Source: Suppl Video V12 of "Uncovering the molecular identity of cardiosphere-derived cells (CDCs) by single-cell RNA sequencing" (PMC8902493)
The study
The authors characterise CDCs, cells grown from human heart biopsies through 3D spheres and growth factors, and test how extracellular vesicles (EVs) from CDCs or from cardiac fibroblasts (CFs), of infant or adult donors, act on other heart cells.

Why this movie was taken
It belongs to the CF scratch (wound healing) assays, V8 to V13, used as a test related to scarring. A cell-free strip is scratched in a CF layer. The assay follows the endothelial one, where mitomycin C was used to block proliferation. Cells were kept in growth medium (positive control), serum-free medium (negative control), or serum-free medium with infant or adult CDC- or CF-EVs; which condition this file shows is not stated. The CFs are probably from adult mice, but this is not certain. Single greyscale transmitted-light view, no fluorescent marker apparent. The printed clock runs from day 0, 0:00 to day 2, 0:00 (48 h). A scale bar in µm is at bottom left, hard to read.

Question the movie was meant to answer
How do the cells bordering the scratch behave, and how does the cell-free area compare over time under this condition?

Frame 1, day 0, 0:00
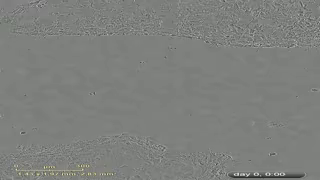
Cardiac fibroblasts maintain the heart's collagen-rich matrix, and after injury they move in, divide and lay down scar. This culture reduces that response to a flat layer with a strip of cells scraped away. In scratched fibroblast layers generally, cells at the cut lose neighbours on one side, extend actin-driven lamellipodia into the open space, grip the substrate through integrin adhesions and pull forward, often as loosely connected individuals rather than as a sheet. Serum growth factors such as PDGF promote this; the study asks whether EVs can alter it. Because the condition here is not stated, and it is unclear whether division was blocked in these fibroblasts, closure alone could not separate migration from proliferation.

The layer has just been wounded. The upper margin is cut almost straight, and the close-up shows tightly packed cells ending abruptly with hardly any protrusions, so migration has barely begun. The lower margin is more ragged and its cells are less well resolved; toward its right end the layer stops, leaving bare substrate down to the edge of the field. The upper layer is itself uneven, densest on the right. Within the gap lie only a few small isolated bodies, probably detached cells or scratch remnants, so nearly all cells entering it should come from the margins.

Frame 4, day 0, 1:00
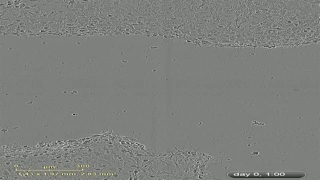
The fibroblasts have not measurably started to close the wound after one hour. Both margins keep their outline and the distance between them. The sideways displacement is shared by the margins and the bodies lying in the gap, so the field shifted and the cells did not migrate. This quiet start fits a lag in which cut-edge cells probably recover from the scrape, reorganise actin and build new adhesions before they can pull forward, but no such step is resolved here.

Cells along the lower cut now stand out as a crowded band of compact, high-contrast bodies, perhaps retracted or heaped by the scratch, although the sharper image accounts for at least part of this. The upper layer now looks fairly continuous, so the unevenness I described earlier was probably largely poor image detail. Most recognisable bodies in the gap keep their relative positions, suggesting they rest on the substrate; a few additional ones could be settled cells or debris, or simply newly resolved.

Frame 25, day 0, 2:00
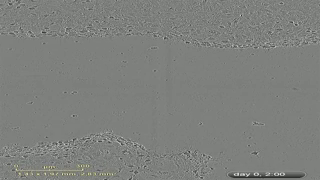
The cut-edge fibroblasts still have not advanced after two hours: both margins keep their outline and the gap keeps its width, so the lag continues. With no shared field shift this time, that reading is firmer. A resting, crowded fibroblast must first rebuild polarity and adhesions toward the free side, so a few hours without net movement is plausible in any of the conditions and does not yet point to one.

The cells within the margins may be reorganising. Near the crest of the lower layer, smooth streaks along the cut now look like separate compact bodies, and the right part of the upper margin shows a similar row. These cells could be rounding or retracting after losing neighbours, though a small focus change could look the same.

In the gap, most recognisable bodies stay put, but one has shifted slightly toward the lower margin relative to its neighbours and a few small specks have vanished, suggesting that some are loosely held remnants.

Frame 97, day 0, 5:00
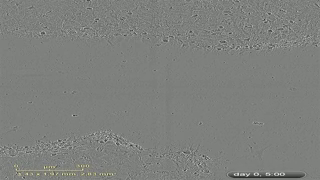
The cut-edge fibroblasts are leaving the lag and starting to polarise into the wound. By 5:00 thin processes reach from the middle of the upper margin and from the right part of the lower layer, where the border has become spiky. From 3:00 onward, the compact, high-contrast row along much of the upper cut loosens and fades, as expected if rounded cells flatten and re-adhere; a focus change may add to this. The gap has hardly narrowed, so the cells are extending before they advance, probably through actin-driven protrusion and new integrin adhesions. The crest of the lower layer stays crowded and lags behind.

Near the bare right end, a compact body loses contrast by 3:00, and a faint, branched cell outline occupies its place by 5:00. This is probably a surviving fibroblast spreading on the substrate, so I was too quick to treat the gap bodies mainly as remnants. Another elongated body beside the upper margin shifts toward it and is no longer distinct, perhaps rejoining the layer.

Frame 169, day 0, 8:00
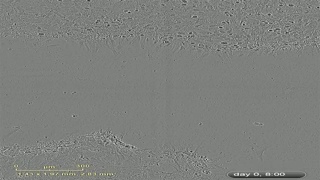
The fibroblasts along the upper cut have moved from scattered probing to broad recruitment. The few processes of 5:00 multiply hour by hour, and by 8:00 a loose fringe of slender cells points into the wound from the middle of that margin, with shorter spikes farther right. The packed layer behind it has barely moved, so only the leading cells are closing the gap so far. They extend separately, with spaces between them, as expected of fibroblasts, whose cell-cell junctions are weaker than those of an epithelial sheet. Lost contact on the free side probably biases Rac-driven actin assembly in that direction; fibroblasts without Rac lack lamellipodia and close such wounds poorly (PMC3817791).

The lower crest still lags, and its right flank has even drawn back, by roughly 60 µm since 1:00, while a thin curved process appears there by 7:00. Contraction of crowded cells whose outer grip was lost could pull the flank in. Near the left end, an isolated cell lengthens into a spindle, and the branched cell near the bare end stays spread, supporting its identity as a living fibroblast. Another compact body, in the right half of the gap, fades from 6:00 as a faint spread outline takes its place, perhaps a second survivor. Most other gap bodies remain inert.

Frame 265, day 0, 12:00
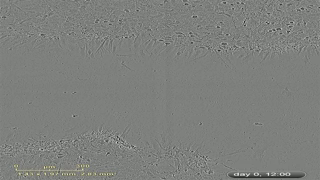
The fibroblasts are passing from protrusion to invasion, and a few now travel ahead of the margin as individuals. The upper fringe lengthens steadily and spreads along nearly the whole cut, including the left end that was quiet at 8:00. From its middle, a slender cell visible just beyond the fringe by 10:00 lies clear of its neighbours by 12:00, angled into the wound. Such a cell must release its rear adhesions as well as grip in front, probably through myosin-driven contraction. The dense layer behind has hardly advanced, so the gap is still mostly open.

The lower layer is catching up unevenly. Its crest stays crowded but puts out paired thin processes on its right flank, while long, spindle-shaped cells reach from its right end onto bare substrate. A faint, star-shaped outline in the right half of the gap is probably another spreading survivor. The left-end spindle is no longer distinct by 12:00, so it may have shortened or rejoined the margin. No division is resolved among the leading cells, so migration best explains this early advance.

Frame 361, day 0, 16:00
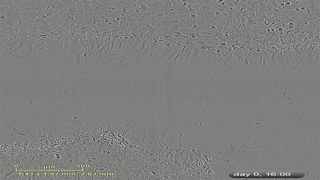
The fibroblasts are turning the fringe of protrusions into a loose front of cells. Along the upper cut, slender processes have become many distinct spindle and teardrop-shaped cells angled into the wound, and the left end now contributes long cells. The packed layer behind has hardly moved, so most of the wound stays open.

Progress is not steady for every cell. The slender leader ahead of the middle lengthens by 13:00, then stays put or falls slightly back, so my earlier account of it travelling as an invader was too strong. It may lack persistent front-to-rear traction. A compact body within the fringe at 16:00 could be a rounding or retracting cell; division is not resolved.

The star-shaped gap cell stretches into a long, branched spindle with little net travel, supporting its identity as a living fibroblast. The lower crest remains crowded but sends new processes from its left flank. Near the bare end, spread cells repeatedly change shape, probably exploring rather than migrating persistently.

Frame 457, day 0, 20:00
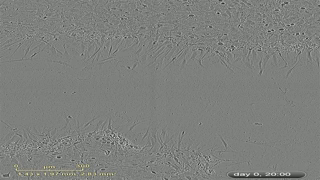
The fibroblasts keep closing the wound from both sides, mainly by lengthening and migrating one at a time. Along the upper cut, spindle cells reach deeper and the right half, formerly shorter, puts out long, thick processes, while the packed layer behind holds its place. Most point across the gap more directly than they look, because the picture is squeezed across the wound. Some leaders at the left nevertheless lie nearly parallel to the cut, so free space biases their direction without fixing it.

The lower crest stays tightly packed but finally sends spikes from its top and left shoulder. Near the lower layer's bare end, a compact cell stretches into a spindle lying clear of the margin.

The stalled upper leader shortens into a compact body by 18:00 and stays compact to 20:00; the spindle now beside it is probably a neighbour reaching out of the fringe. Rounding that lasts this long fits loss of adhesion better than ordinary division. The compact body seen in the fringe at 16:00 shrinks to a persistent small body with no daughters beside it, so that cell may be detaching or dying. One gap body I had counted as inert drifts left near new thin processes while its neighbours stay fixed, so it may be a living cell or debris being pulled.

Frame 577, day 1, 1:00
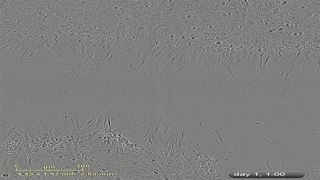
The upper fibroblasts are now mostly rearranging rather than gaining ground, while the lower ones advance more clearly. Along the middle of the upper cut, leading tips reach about the same depth as at 20:00, and one well-marked spindle keeps its cell body almost in place for five hours. On the right, a hooked cell gives way to thin, separate processes by 23:00, and a long process farther right bends sideways at its tip. These fibroblasts are probably extending and retracting with their rears still anchored, so polarity alone does not yield net travel. In other work too, fibroblasts move discontinuously, with transient protrusions and abrupt retractions of a narrow tail (PMC10881163).

The stalled upper leader ends about six hours of rounding: still compact at 0:00, it has spread into a small branched cell by 1:00. It therefore survived, and a single outline replaces it, which favours re-adhesion over division.

From the lower crest and its right flank, spindles lengthen into the gap, and the detached spindle beyond them moves slowly toward open space, suggesting coordinated front grip and rear release. The branched cell near the bare end stretches into a very long, thin form, whereas the gap's other branched survivor becomes fainter and less extended. The wound remains largely open, and no division is resolved; slow closure alone cannot identify the treatment.

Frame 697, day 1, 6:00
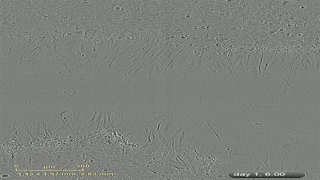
The fibroblast fronts are still advancing mainly through a few individuals, while most upper-margin cells keep remodelling at about the same depth. At the right of that margin, a spindle shortens by 2:00; by 3:00 a compact body lies farther out, and by 5:00 a branched cell stands clear of the fringe. The simplest reading is rear release followed by re-spreading, although the fading gap survivor lay just beyond, so their outlines may be combined. Nearby, the process with the sideways tip comes apart: its stalk fades from 1:00, and by 5:00 the tip is a faint, slender cell on its own, shifting along the wound. It was probably a thinly spread fibroblast that let go of the margin. Behind it a pair of cells thickens and darkens, consistent with contraction of their bodies.

Below, the detached spindle continues slowly into open space without losing its elongated shape, a sign of persistent polarity. At the left, a dark, hooked cell appears by 6:00 beside the drifting gap body, which keeps its own small outline; that body may therefore be debris pulled by a living neighbour. Near the bare end, the very long cell branches again, so its earlier stretching was not sustained migration. The wound stays largely open, with no division resolved.

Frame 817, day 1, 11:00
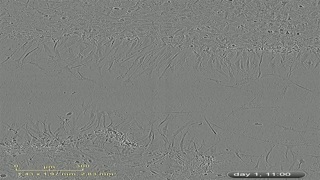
The fibroblasts still gain ground mainly through single cells, and two of these now travel along the wound instead of crossing it. At the right of the upper margin, one arm of the branched outline thickens by 9:00, then draws out into a long spindle heading sideways, while the faint lower arm stays behind. This supports my suspicion that the outline combined two cells, a mobile fibroblast and the stationary gap survivor. The slender cell released from the sideways process stretches into a long, thin form nearly parallel to the cut, just beyond the fringe. Without neighbours to constrain them, such cells probably follow their own polarity.

Nearby, one of the darkened pair fades while the other joins a long process still rooted at the margin, its tip hardly deeper: stretching without rear release.

Below, the detached spindle keeps creeping outward; since 20:00 it has averaged roughly 12 µm per hour. The hooked cell at the left rounds up by 8:00 and is still compact at 11:00, with the small gap body distinct beside it; retraction fits, and no daughters are resolved. Near the bare end, a compact body shrinks to a dot while a curved cell beside it straightens into a spindle; they look like two separate objects. The middle of the wound remains open.

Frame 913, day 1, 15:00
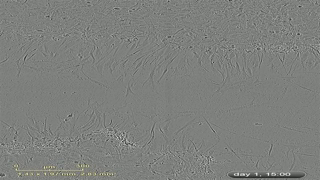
The fibroblasts send a new leader into the middle of the wound while other leaders stall or pull back. A spindle still aligned with the upper fringe at 12:00 gives way by 13:00 to a faint branched outline just beyond it, which sharpens by 15:00 into a cell clear of its neighbours. Rear detachment followed by re-spreading is the simplest reading. Farther left, a thin leading process lengthens quickly until about 13:00, then gains little while its thick rear end fades, probably as the cell body shifts or flattens along it.

At the right of the upper margin, the long rooted process shortens, so stretching there did not become travel. Below, the detached spindle now stays in place: its polarity persists, but its steady creep has paused. The crest holds its position, although the paired cells on its right flank lengthen toward the gap. The wound remains open, with no division resolved.

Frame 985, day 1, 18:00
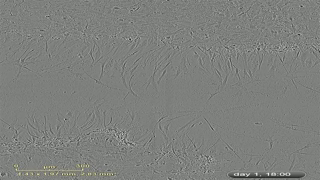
The fibroblasts are turning long exploratory processes into real advance, as cell bodies follow their tips into the wound. Left of the middle of the upper fringe, the thin leading process reaches farther into the gap, and by 17:00 a thick body has appeared partway along it; this supports my guess that its fading rear reflected a body shifting forward, probably by myosin contraction against adhesions at the front. On the right, the rooted process that had shortened stays short, and a different cell, rooted nearer the middle, reaches out hour by hour until it holds the deepest tip of its neighbourhood at 18:00. The lead thus passes from one cell to another instead of staying with one persistent leader.

The new mid-wound leader gains little ground, but long, curved cells now bridge from the fringe to it, probably using the freed space behind it. Below, one of the paired flank cells rises into the gap and arches sideways, while the detached spindle still makes hardly any headway. The formerly hooked cell at the left, compact for about ten hours, loses contrast by 18:00, so it may be flattening or dying; the small gap body beside it is unchanged. Near the bare end, a spindle becomes branched in place, again reshaping without travel. The fronts have not met, and no division is resolved.

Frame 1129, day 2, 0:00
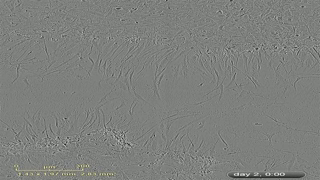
The fibroblasts finish the two days by starting to bridge the wound locally. Left of the middle, the long leading process loses its outline from 21:00 while spindles appear deeper, probably including its own cell body released at the rear. By 0:00 these spindles and rising lower-crest cells leave only a narrow space between the fronts, perhaps a tenth to a fifth of the starting gap, though stable contact is not resolved.

Elsewhere leaders still reshape. On the right, the newly outreaching cell thickens by 20:00 into a dark spindle almost separate from the cells behind it, then thins and branches while a vertical body rises behind; its tip keeps its depth, so this is reshaping without loss of ground. Beside it, two short cells lengthen into parallel spindles and edge outward; they could be neighbours or daughters, as no division is caught. At the left, the compact, formerly hooked cell is no longer visible, leaving only the small gap body, which confirms that the two were separate. Below, the detached spindle can no longer be followed with confidence.

The lower crest is still tightly packed, so crowding there has not relaxed in 48 h. Scattered single-cell migration has left much of the wound thinly covered or open, especially on the right; without controls, this cannot reveal whether EVs helped or hindered.

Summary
Cardiac fibroblasts at a cut lose neighbours on one side, polarise toward the free space, and probably pull themselves in by actin-driven protrusion, integrin grip and rear release. Here they began with a lag: from 0:00 to 2:00 neither margin advanced, and by 5:00 only thin processes had appeared. By 8:00 a loose fringe pointed into the wound from the upper cut, while the right flank of the lower crest had drawn back slightly. By 16:00 the fringe had become separate spindle-shaped cells, and the packed layer behind hardly moved. The lower crest responded later, with spikes by 20:00, when a spindle also lay clear near the bare end. During day 1 many cells extended, stalled and retracted; one leader rounded up from day 0, 18:00 and re-spread by day 1, 1:00. Net gain came from a few individuals whose bodies followed their tips, as seen by day 1, 18:00, and the lead passed between cells. By day 2, 0:00 the fronts nearly met left of the middle, but much of the wound stayed open. No division was resolved, so migration best explains the visible advance, though proliferation is not excluded.

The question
The movie answers this partly. It shows clearly how the bordering fibroblasts behave: they leave the margins as loosely connected spindles rather than as a sheet, after a lag, and with frequent stalls (day 0, 5:00 and 20:00; day 1, 11:00). The cell-free strip, roughly 1 mm wide at first, shrinks slowly and unevenly. It is almost unchanged at 5:00. At 20:00 the space between the fringes is about half its starting width left of the middle, but still two-thirds to four-fifths of it on the right. At day 2, 0:00 perhaps a tenth to a fifth remains left of the middle, about three-tenths at the left end and very roughly two-fifths on the right. These are estimates, because sparse cells leave the border ambiguous. None of the paper's other five fibroblast scratch movies shows a continuous layer across its wound at 48 h either, but their starting wounds differ and their frames do not name the condition. Without matched, identified controls, the movie cannot show whether EVs or serum changed closure.

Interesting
First, the lower crest stays tightly packed for 48 h while cells on its flanks migrate, and its right flank even draws back by roughly 60 µm between day 0, 1:00 and 8:00. Crowding, contraction, heaped matrix or scratch damage could explain this. I am confident of the persistence and the retreat, not the cause. Viability dyes, collagen and fibronectin staining, a contractility inhibitor and wounds made with removable inserts would separate these.

Second, neighbouring fibroblasts in the middle of the upper fringe share an oblique tilt, clear at 20:00 and day 1, 11:00. The picture is squeezed across the wound, so the tilt looks larger than it is: allowing for the printed field size, the cells lean only about 15 to 20 degrees from straight across, yet nearly all lean the same way, unlike those on the right. Contact guidance along neighbours, deposited matrix or scratch grooves might set it. The shared lean is fairly certain, the mechanism a guess. Orientation mapping on grooved and smooth substrates, with N-cadherin or fibronectin blocked, would test it.

Third, isolated cells near the bare end repeatedly change shape with little net travel, yet one detached spindle kept its direction there, averaging roughly 12 µm per hour from day 0, 20:00 to day 1, 11:00 before stalling. Neighbours are therefore not needed for persistence, though they may help; stable front-to-rear polarity may matter more. My confidence is moderate, because identities can be lost between hourly images. Nuclear labelling and tracking, comparing sparsely seeded and margin cells, would test it.

